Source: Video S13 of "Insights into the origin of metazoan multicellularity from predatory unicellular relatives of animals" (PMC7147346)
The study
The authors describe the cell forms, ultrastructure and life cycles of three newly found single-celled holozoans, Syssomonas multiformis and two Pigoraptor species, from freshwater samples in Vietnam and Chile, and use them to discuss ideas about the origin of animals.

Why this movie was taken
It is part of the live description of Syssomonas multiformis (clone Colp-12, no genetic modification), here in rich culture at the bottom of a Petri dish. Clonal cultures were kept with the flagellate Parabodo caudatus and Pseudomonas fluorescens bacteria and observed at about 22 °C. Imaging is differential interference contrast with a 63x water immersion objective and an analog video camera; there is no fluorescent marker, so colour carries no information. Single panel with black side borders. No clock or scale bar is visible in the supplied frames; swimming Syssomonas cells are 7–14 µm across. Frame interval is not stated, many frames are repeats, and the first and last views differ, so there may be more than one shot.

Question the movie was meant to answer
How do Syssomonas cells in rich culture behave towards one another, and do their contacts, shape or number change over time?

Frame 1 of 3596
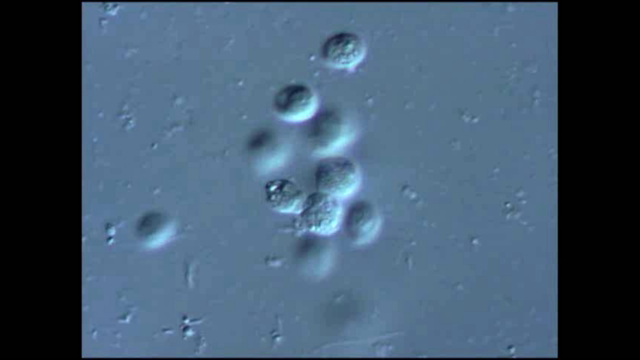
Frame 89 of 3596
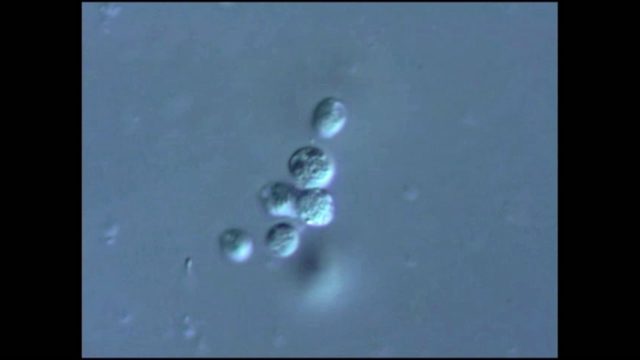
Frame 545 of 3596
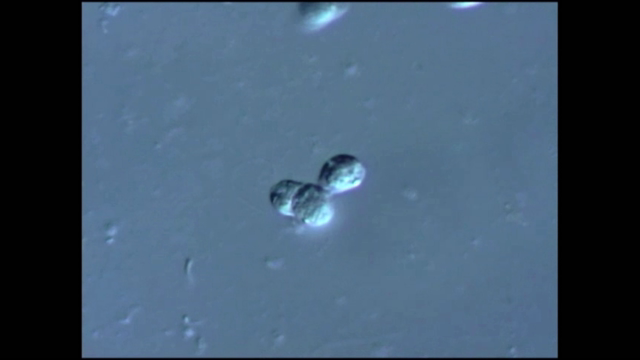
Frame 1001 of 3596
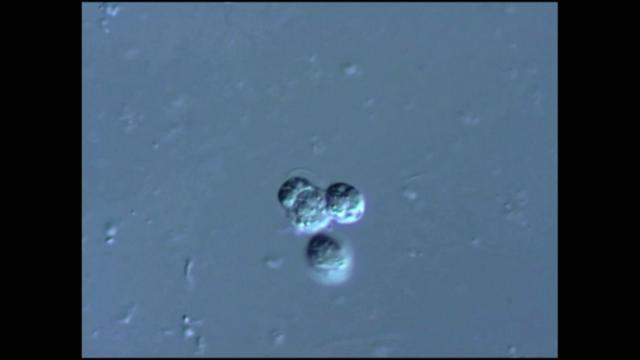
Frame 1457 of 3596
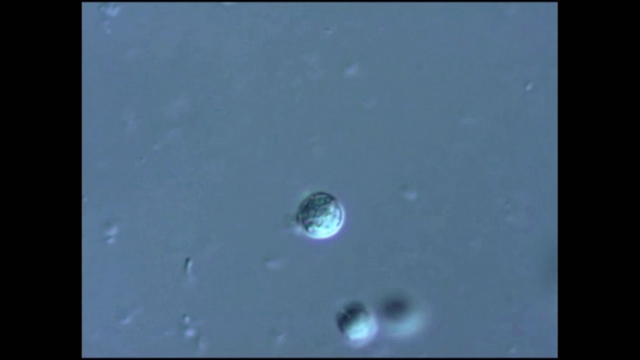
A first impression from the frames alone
The refractile 'daughter' may be the refractile original partner coming apart again. Seen: in frame 1 one of the touching cells has strongly refractile inclusions. After fusion the main body looks finely granular. The second body at 2361–2464 is coarsely refractile, with knobs around a clearer centre, and differs from its parent. Inference: if contents had mixed fully and then divided, the two products would be expected to look alike unless granules are sorted. Two explanations deserve a test: unequal sorting of reserves or food vacuoles into one daughter, or one partner keeping its contents inside an apparently fused body and re-emerging. The second would make the fusion reversible or incomplete.

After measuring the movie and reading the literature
"Fused" cells may never have fully merged
In one filmed pair of single-celled animal relatives, labelled as fusing completely and then budding a daughter, an inner outline lies inside the merged body before the labelled budding and the second body opens out from beyond it, so the pair may have stacked and parted again, although the outline is missing for a stretch in between.

What is missing comes first. Whether two cells fused can only be shown with a membrane or cytoplasm marker, and this movie has none. It also shows a single pair. Everything below describes that one event.

Syssomonas is a single-celled relative of animals. The authors use this movie to say that cells can merge completely and that young cells then bud off. The first reader saw that the "daughter" looks coarse, as one starting cell did, and asked whether that cell was coming back out.

The coarse texture is real: 7 of 8 daughter frames exceed all 7 parent frames, including the parent's sharpest. But the match to the starting cell fails. The small partner's bright inclusions fade by frame 205, well before merging, and the daughter's rough surface appears only after its smooth edge has emerged. Texture cannot say who the daughter is.

Shape gives a better, still incomplete, clue. From 1147 to 1345 the partner sits as a cap on the core, with a curved line between them. From 1459 to 1597, around the "complete fusion" label, a strong inner ring lies inside the body in 17 of 24 frames. In the same test 0 of 62 free-cell detections and 0 of 20 later-parent frames show one as strong. The outer layer then opens as a crescent, moves aside and upward, and becomes the second body, with no visitor seen docking in the frames when the body is alone.

The main evidence against this reading is a gap. Between 1363 and 1453 the ring is found in 0 of 16 frames. Focus may hide it, but real fusion followed by a new boundary would look the same. The daughter is also somewhat larger than the partner had been, and volumes read by eye fit both wrapping and fusion.

My preferred account, at a little under even odds, is that the partner climbed over or around the core and later rounded up again. True fusion with division, or division inside a thin wall, remain serious rivals. That the outer layer is the partner, and why the daughter is rough, are inferences.

None of five other movies opened repeats it; only one had comparable aggregates. Figures 1 and 2 and supplementary Fig. S1 do not show this stage. The nearest test in print is two-dye mixing with 3D stacks in Ministeria. Applied here, one dye per product would mean stacking; both dyes in each would mean fusion. The result is a caution about one sequence, not a claim about the species.

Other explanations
1. True fusion, then unequal division or budding (authors' view; granule sorting is a variant). For: 0 of 16 frames show the ring at 1363-1453; round single outline; outer volume ~94,000 px3 near the sum of the two cells, ~105,000. Against: strong inner ring before the first budding label (frame 1819) and no furrow seen; but an early division would also give such a line. About 30%.
2. Fusion, then a cyst wall or shrinking from a thin wall, with division inside. For: the ring appears after the gap, as a new wall would; cysts and division inside them occur in this species, and S5 shows a body within a clear rim. Against: the outer layer appears to become the second body, with no empty envelope left. No matched cyst ring was measured. About 15%.
3. A swimmer landed and was mistaken for a daughter, or cells were swapped while crowded (1813-2131). Against: crescent opens while the body is alone, 1579-1795. About 7%.
4. Focus or DIC halo. Against: 0 of 62 sharp free-cell detections and 0 of 20 later-parent frames show a strong ring. Not excluded for two stacked cells, which would still mean two bodies. About 3%.
A feeding attempt on a conspecific could be the motive for the first explanation; untested (a check shows joint feeding on prey in a similar cluster).

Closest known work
Nearest: PMC7147346 (source, opened in passages). Same: this very sequence, plus reversible aggregation without membrane fusion. Left as new: only the reading that in this 1 pair an inner outline is present and the "daughter" may be the partner leaving.
PMC13366479 (opened in passages): Ministeria vibrans mixed with two membrane dyes; about 10% double-stained in aggregation conditions, 3D stacks used to weigh cannibalism against fusion, one clear fusion filmed. Same question in another holozoan, with the test missing here; passages read report no re-separation.
Not opened, seen as search results only: PMC7641356 (Cochliopodium, cell and nuclear fusion); PMC10190626 and PMC11059358 (entosis, cell-in-cell in animal cells). Cell-in-cell and temporary contact are known kinds elsewhere. Eight searches (35 among them seven listed here) found no re-examination of Syssomonas fusion.

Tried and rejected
Granules as an identity tag: rejected (partner loses them by frame 205; roughness appears late). Focus as the cause of coarseness: rejected (7 of 8 daughter frames above all 7 parent frames). Ring as the normal look of a single cell: rejected (0 of 62 controls). Continuous boundary from contact to separation: NOT supported, 0 of 16 frames at 1363-1453. First two segmentations failed through a hole-filling error; the third gave loose outlines, so sizes are by eye. Automatic tracking in a check failed after 1603 and is replaced by hand centres in a check. A large jump occurs at 2647, none before it; the view shifts slightly near 1560. Frame interval unknown, so no rates. Dye, membrane or nuclear test: cannot be run on this movie. Ring test on a confirmed Syssomonas cyst: not run.

